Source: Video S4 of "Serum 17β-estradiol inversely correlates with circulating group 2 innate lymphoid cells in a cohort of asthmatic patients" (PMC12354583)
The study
The authors compare control (CTL) HL60 cells with plcg2 knockdown (plcg2kd) cells, stimulating them with chemoattractants such as fMLP and filming signalling reporters, actin and migration.

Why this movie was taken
It follows the protein CAPRI, tagged with GFP (green), in living cells given 10 nM fMLP at the start. The fMLP is mixed with Alexa 594 (red), so red marks the arrival of stimulus, not a cell structure. Top row, CTL: green, red, transmitted light, merge. Bottom row, plcg2kd: green, transmitted light, red, merge. The printed clock runs from 0.0 to 60.0 s over 31 frames, about 2 s apart. The bottom row is blank in the last frame, probably because its recording is shorter. Scale bars are labelled 10 µm in the frames (the legend says 5 µm).

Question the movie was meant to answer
Where is CAPRI-GFP in the cell before and after fMLP arrives, and does this differ between CTL and plcg2kd cells?

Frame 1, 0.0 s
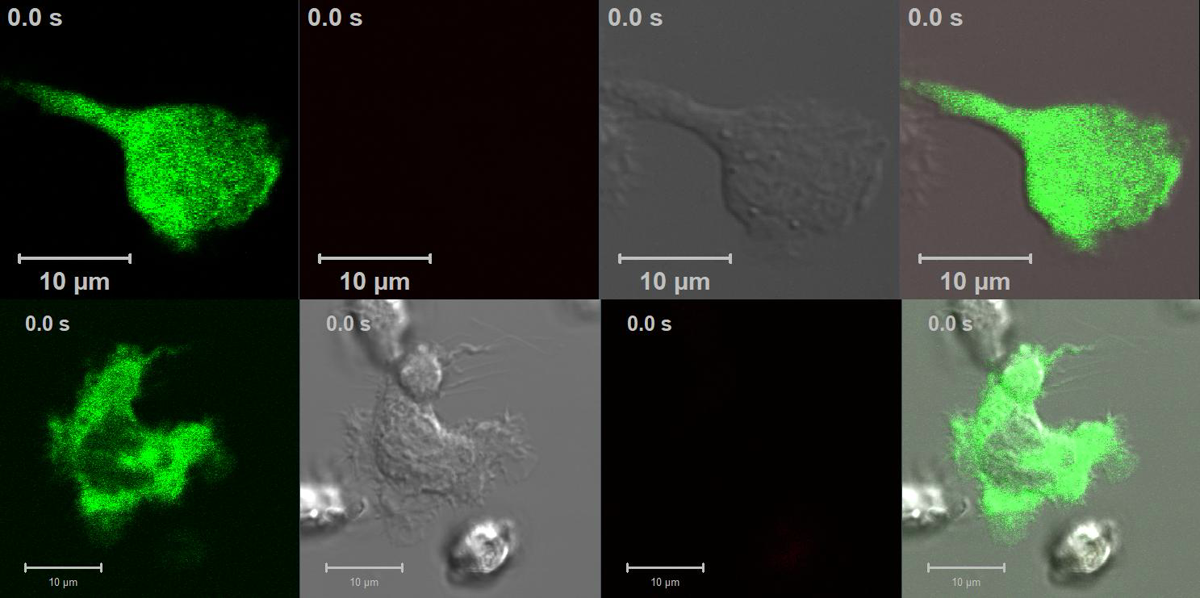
The system is the fast arm of chemoattractant signalling in neutrophil-like cells. From other work, fMLP binds a Gi-coupled receptor, which activates Ras and also phospholipase C. PLC cleaves PIP2 into diacylglycerol and IP3, and IP3 releases stored calcium. CAPRI is a Ras GTPase-activating protein whose C2 domains help bring it from cytosol to plasma membrane when calcium rises, where it shuts Ras off and helps the cell adapt. The experiment asks whether PLCγ2 is needed for that recruitment: if it supplies much of the calcium signal, knockdown should weaken CAPRI's move to the membrane.

Both cells are still unstimulated, with no appreciable Alexa 594 around them. The CTL cell is already polarised, with a broad body and a long tapered extension, probably its trailing end. CAPRI-GFP fills the cytoplasm and this extension, without a continuous membrane rim. The plcg2kd cell is flattened and many-lobed, with ruffled, spiky margins; CAPRI-GFP fills its lobes but is weaker centrally, perhaps where the nucleus or other organelles exclude it. Its patchiness therefore probably reflects cell thickness and excluded volume rather than membrane binding. Resting CAPRI looks mainly cytosolic in both, although their different shapes complicate comparison.

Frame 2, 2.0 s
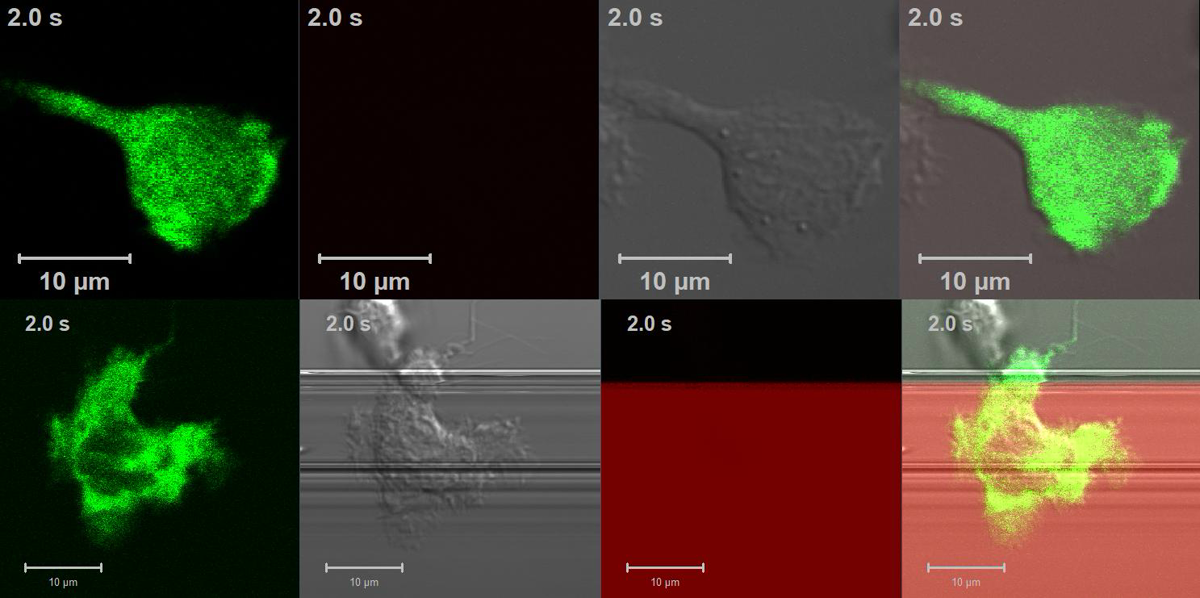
The plcg2kd cell has just met the stimulus, while the CTL cell is still waiting. Alexa 594 floods the medium around the knockdown cell partway through the scan. The straight boundary marks when the dye arrived between scan lines, not a gradient across the cell, so nearly the whole surface was probably exposed almost at once.

Its CAPRI-GFP still fills the lobes around darker central areas, with no continuous membrane rim. That doesn't yet argue for a defect: receptor activation, PLC activity and calcium release typically need a few seconds to draw a C2-domain protein to the membrane, and this cell has had under about two.

The CTL cell, with no dye around it, keeps CAPRI throughout its body and tail. Its broad margin, probably the front, nevertheless brightens from about two-thirds of the deep cytoplasm's level to nearly equal to it. Because no stimulus has arrived, this must be spontaneous ruffling or a small focus change, so a brighter margin is not by itself evidence of fMLP-driven recruitment. The two cells must be compared from their own dye arrival, not by shared clock time.

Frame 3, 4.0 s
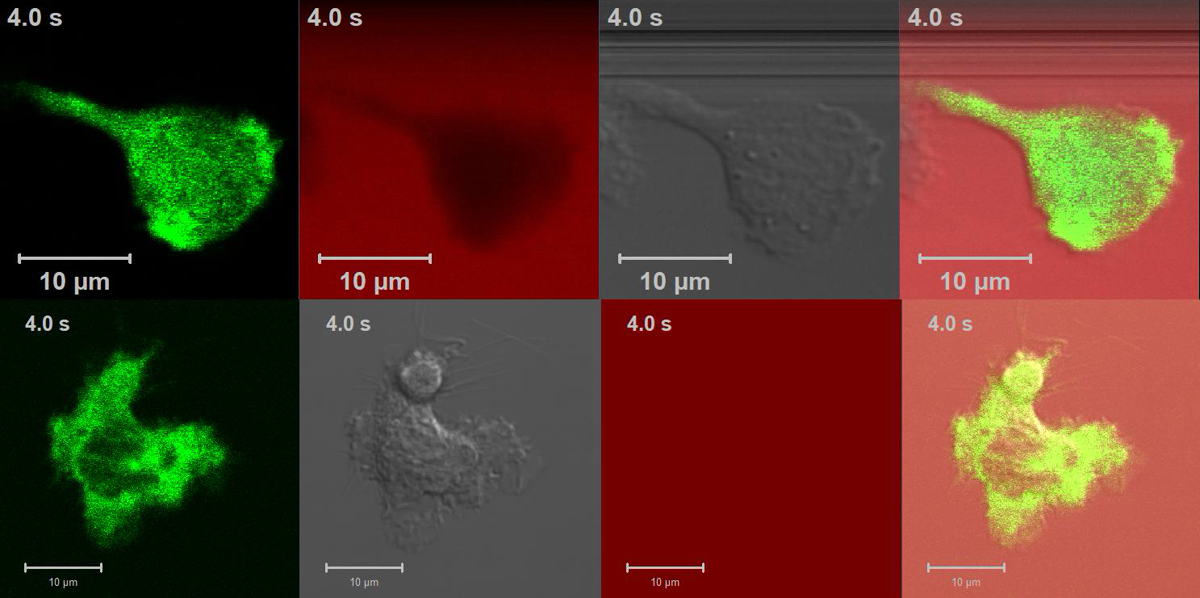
The CTL cell now meets the stimulus, so its signalling clock starts about one frame behind the knockdown's. Alexa 594 fills the medium and the cell stands out as a dark silhouette, tail included, because the dye stays outside. fMLP can therefore act on receptors over most of its exposed surface. CAPRI-GFP nevertheless still fills the body and tail, with no continuous rim. The bright patch at one corner of the body strengthens no faster than it did before the dye came, so it is probably thicker cytoplasm or ruffling rather than recruitment.

The plcg2kd cell has had roughly 2 s of exposure, and its CAPRI also remains spread through the lobes around dimmer central areas. Neither cell has clearly recruited CAPRI, so PLCγ2 dependence can't yet be judged. The loosely attached, refractile neighbours around the knockdown cell have disappeared, probably swept away by the fluid addition rather than by migrating, which would be too slow. A round knob about 5 µm wide stays on the upper lobe. CAPRI-GFP runs through it at the lobe's level, and fine fibres radiated from this region before stimulation, so it is probably a thick, perhaps trailing, part of the same cell with retraction fibres.

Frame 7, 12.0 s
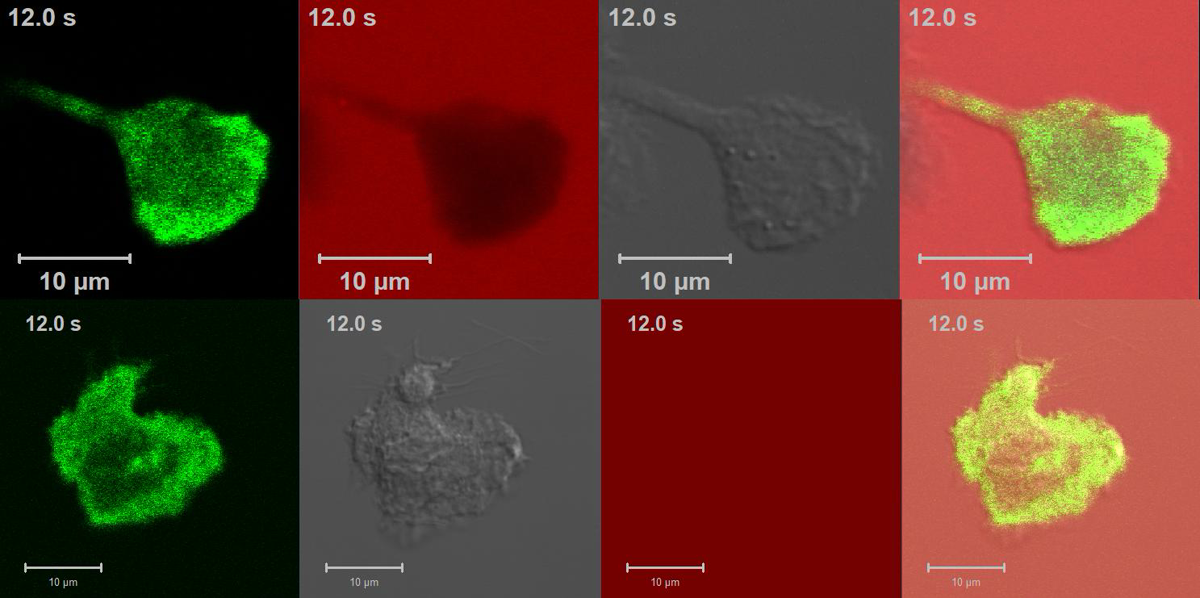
The CTL cell is now moving CAPRI to its periphery, as expected if fMLP has triggered calcium release and the C2 domains are binding membrane. CAPRI brightens along the broad margin about 2 s after dye arrival. By 4 s the outermost micrometre is nearly twice as bright as the deep cytoplasm, up from about equal, while that cytoplasm dims by about a fifth. The nearly continuous band persists and widens inward by 8 s. The margin meanwhile draws back about 0.6 µm, so the band is not made by a front spreading forward, although contraction could thicken the edge. CAPRI stays weak along the flanks and tail although fMLP surrounds the cell, so recruitment probably follows existing polarity.

The plcg2kd cell responds too: the gap between its lower and side lobes fills, probably by actin-driven spreading, while the thin lobe tips draw in or thin out. Its CAPRI-filled footprint grows by roughly 8%, mostly within about 6 s of exposure, so the cell is rounding up its outline as much as spreading. About 10 s after exposure, CAPRI along the lower margin is some 25% brighter than 2–3 µm inside, a shallow rim beside the CTL band. This favours weaker recruitment, but the shape change confounds it.

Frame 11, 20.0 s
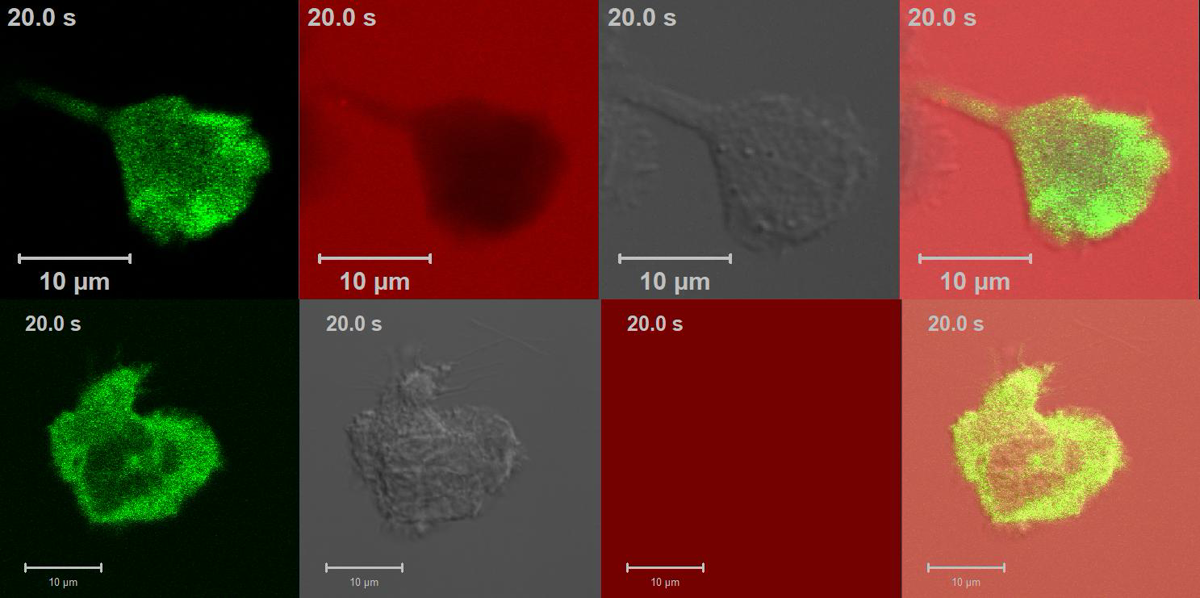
The CTL cell is losing CAPRI from its outer edge, and the continuous band gives way to patches. Signal in the outermost micrometre falls by nearly a third between about 8 and 16 s after dye arrival, twice the loss of the whole cell, whereas the zone 2–3 µm inside barely changes. Alexa 594 stays within a few percent of its peak, so the loss begins while stimulus is still present, as expected if calcium is falling and the C2 domains let go. The patches set back from the edge may be folded or obliquely sectioned membrane, and the broad margin becomes scalloped as it draws back another 0.4 µm, so actin-driven ruffling could also be carrying CAPRI inward. The tail dims by over a third while its dye shadow weakens too, so it is probably thinning or leaving the focal plane.

The plcg2kd cell has largely stopped changing shape. Its CAPRI remains a broad peripheral zone around a more clearly defined dim centre, with the shallow enrichment along its lower margin holding but not sharpening into a CTL-like rim about 18 s after exposure. A merely delayed CTL-like response therefore looks less likely. The round knob on its upper lobe is sinking into the flattening lobe.

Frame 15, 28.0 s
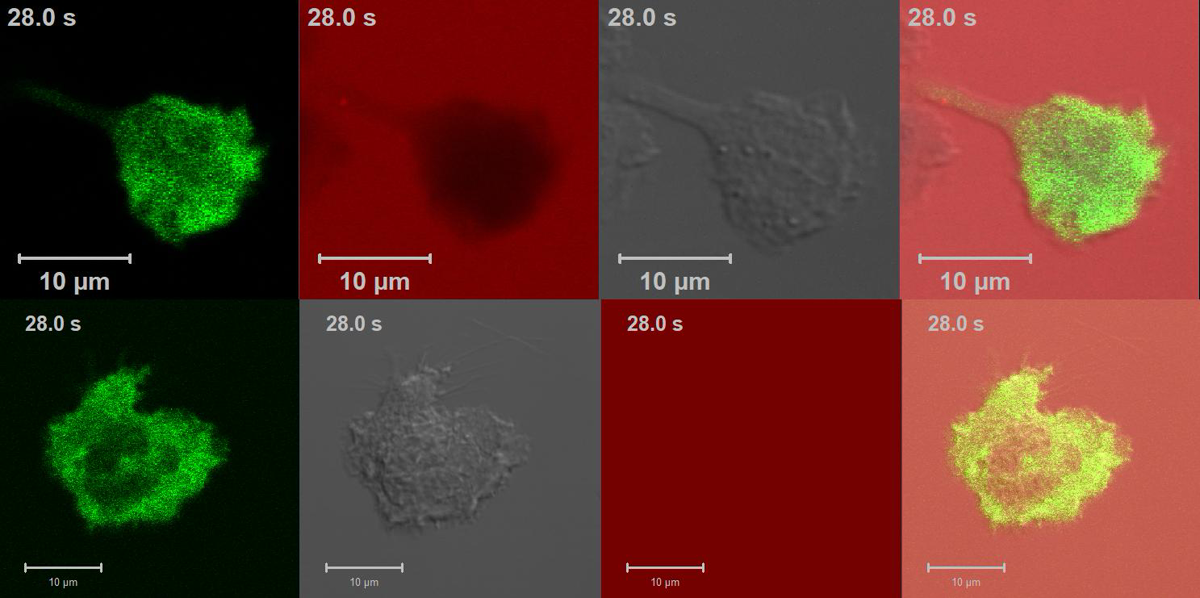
The CTL cell is evening out what remains of its CAPRI response. Edge signal, having fallen earlier, now stays nearly level, while the patches behind it lose contrast and the deep cytoplasm brightens by roughly 8%, leaving a weaker, mottled distribution by 24 s after dye arrival. Photobleaching would not brighten the interior, but the clearest step comes with a one-frame brightening of the whole cell, tail included, so a focus shift contributes and the rate of return to cytosol is uncertain. A self-limiting response, with calcium pumped out or back into stores, fits. Alexa 594 falls by about an eighth over these 8 s, but most of the edge loss came before that, so a weakening stimulus cannot have started it. The broad margin draws back another half micrometre and becomes jagged, so collapsing ruffles could also contribute.

The plcg2kd cell shows only a faint counterpart: the shallow enrichment along its lower margin fades to about half by 26 s after exposure, while most CAPRI still lies in a broad zone around dim central areas. These form a lobed C shape, suggesting a neutrophil-like nucleus that excludes CAPRI. The knob on the upper lobe has flattened away, and the edge becomes more scalloped, suggesting continued actin remodelling.

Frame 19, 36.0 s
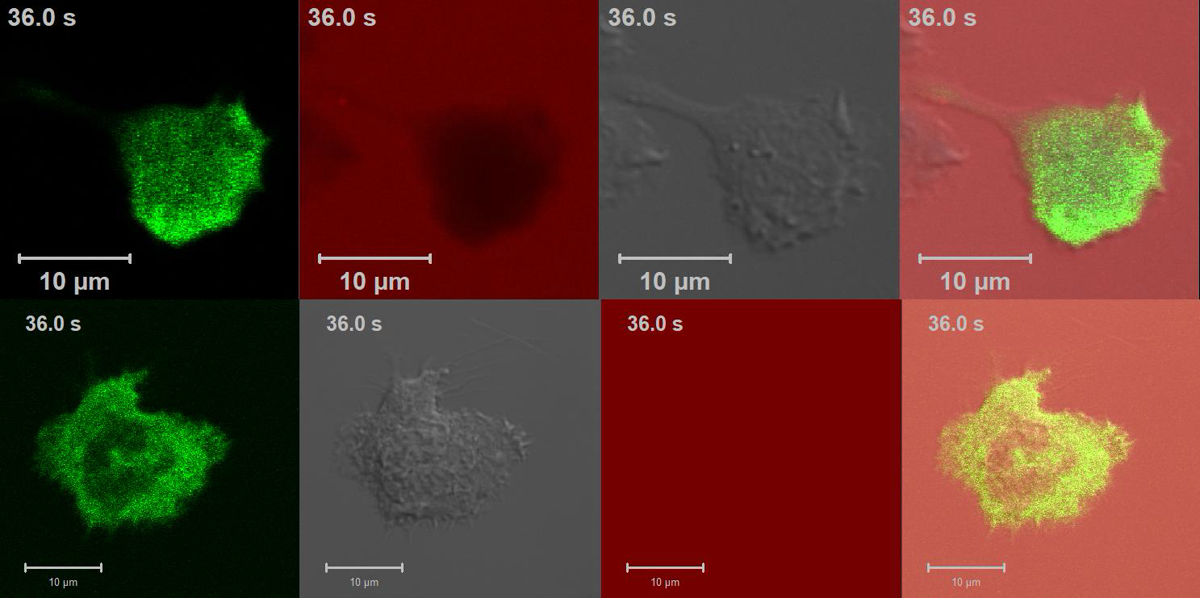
The CTL cell, having released most of its CAPRI from the broad margin, now reorganises into local protrusive zones rather than repeating the global response. CAPRI stays mostly spread through the body, but from about 28 s after dye arrival it builds up at one corner of the broad margin and, more weakly, in a pointed ruffle at the other. The corner signal is a wedge a few micrometres deep, so thicker cytoplasm in an actin-rich protrusion is likelier than a membrane rim, though local re-recruitment is possible. The tail's CAPRI nearly vanishes while the tail remains visible in transmitted light, suggesting that it has thinned or lies out of focus rather than fully retracted.

The plcg2kd cell resumes spreading sideways, pushing out thin, spiky flanks in which CAPRI is dimmer than in the neighbouring cytoplasm. That fits cytosolic CAPRI filling a thin layer. Its actin machinery therefore probably still works, while a sharp CAPRI rim remains absent about 34 s after exposure.

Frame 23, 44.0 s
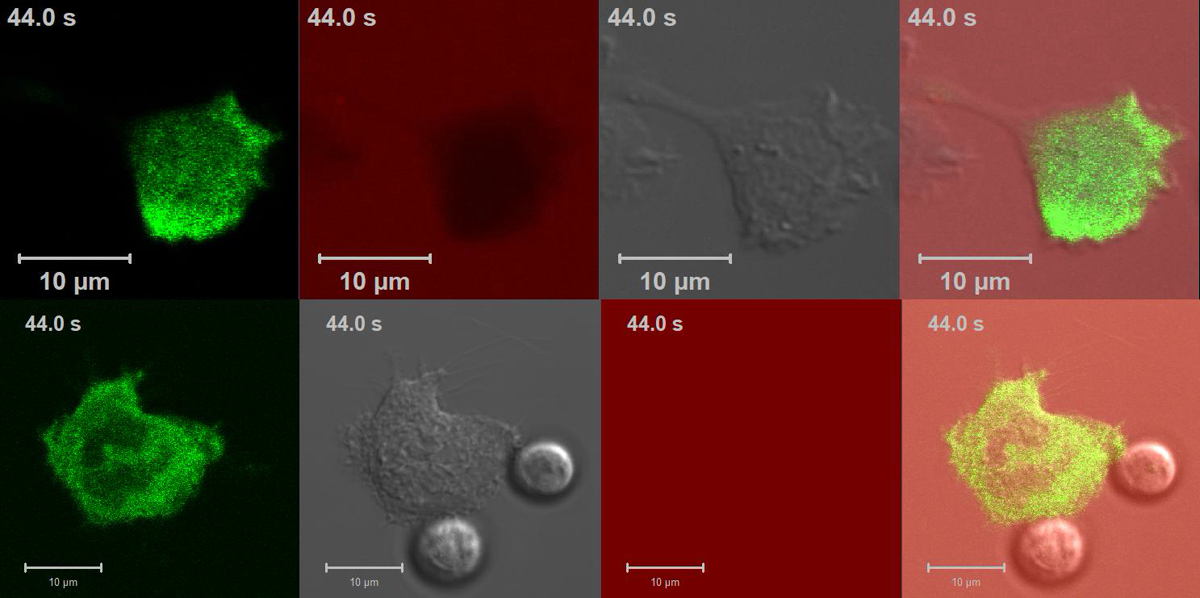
The CTL cell is now pulling its rear forward more than it is extending its front. Over 8 s the tail-side flank moves about 0.7 µm toward the broad margin, while the opposite margin gains only about 0.2 µm and the body narrows slightly. Pointed protrusions persist there, so rear contraction and front ruffling may be starting to coordinate, but this is not yet clear migration. CAPRI remains concentrated in the lower corner but not along the whole edge. Its persistence there about 40 s after dye arrival fits a thick, actin-rich region or local membrane retention, rather than a second response along the whole margin.

The plcg2kd cell stays in place but begins to draw in, its footprint shrinking by about 7%, mainly as its spiky left flank retracts, although its lower-right margin fills out. CAPRI still forms a broad peripheral zone, a little more compact on the left, where retraction could simply thicken the cytoplasm. Two rounded cells reach its edge at a few micrometres per second, so they are drifting in the fluid, not crawling. They show no clear CAPRI-GFP, probably because they lack expression or lie out of focus.

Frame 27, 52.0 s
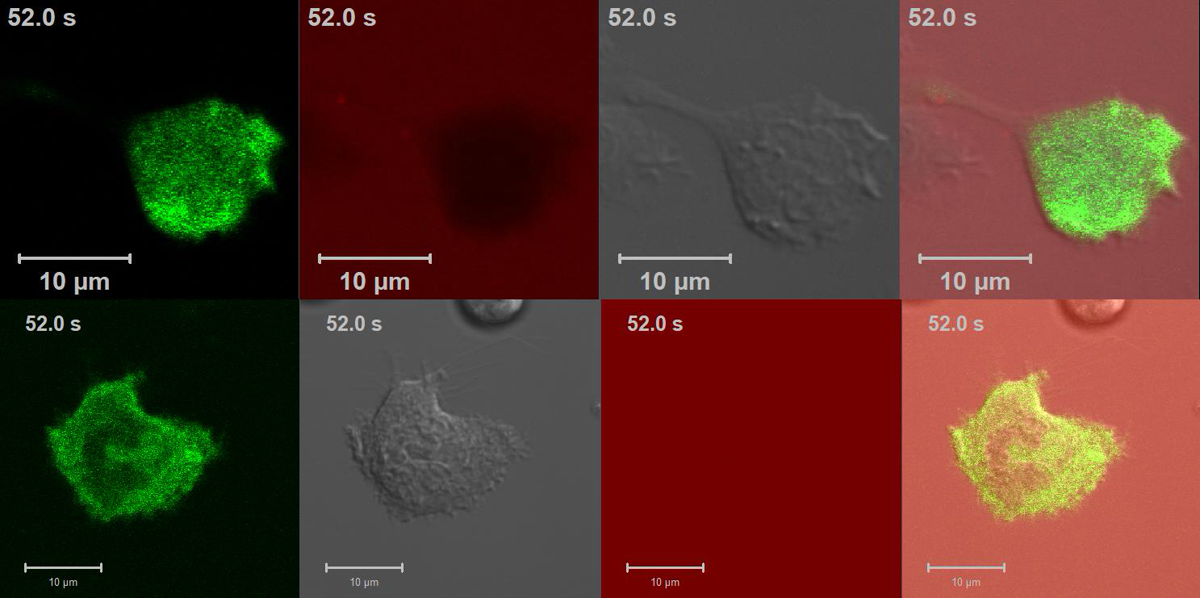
The CTL cell is evening out the CAPRI in its lower corner and pushing its front forward, without repeating the early recruitment. The margin opposite the tail advances about 0.6 µm over 8 s while the tail-side flank stays put, so protrusion now leads. The corner stays concentrated until about 44 s after dye arrival, then its contrast drops over the next 2–4 s as it rounds off, leaving patchy CAPRI throughout the cell and brighter spots in the advancing ruffles. The whole cell brightens at the same time, so refocusing contributes. Loss of contrast together with shape fits a thick ruffle collapsing, though local membrane release is possible. The pointed upper ruffle also subsides while protrusions opposite the tail persist, so protrusive activity is probably being narrowed to fewer sites.

The plcg2kd cell keeps contracting: its footprint shrinks by about another 9% as its side lobe tapers and its opposite flank steepens and folds, suggesting cortical tension as well as remodelling. It still shows no distinct CAPRI rim about 50 s after exposure, and the slight edge brightening now is what a thickening, contracting edge would give. One rounded cell drifts directly over it at several micrometres per second without dislodging it, so the knockdown cell is firmly attached.

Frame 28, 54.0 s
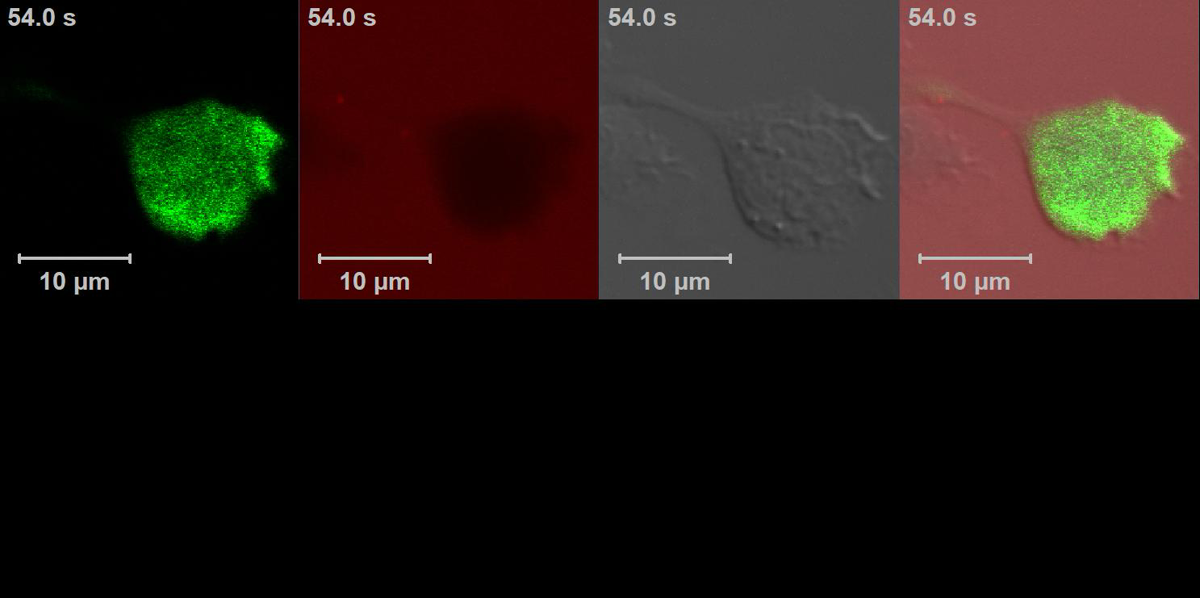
The CTL cell stays in its late, adapted-looking state, about 50 s after dye arrival. CAPRI remains spread through the body, with no continuous rim, although Alexa 594 still surrounds the cell at roughly half its peak brightness. Its lower margin becomes slightly more notched and the CAPRI patch there spreads a little along the edge, while the ruffles opposite the tail persist. Changes this small over 2 s fit ordinary actin-driven edge remodelling better than renewed membrane recruitment.

The plcg2kd recording has ended, so the blank panels say nothing about that cell. It was last seen at nearly the same exposure, about 50 s, which allows a matched comparison: the CTL cell recruited CAPRI strongly to its broad margin within about 4 s and then released it from the edge, whereas the knockdown cell formed only a shallow, slower enrichment that its change of shape could explain. That supports a role for PLCγ2 in recruitment, probably through calcium, but calcium is not measured here, and one cell per condition, with very different shapes, cannot establish it.

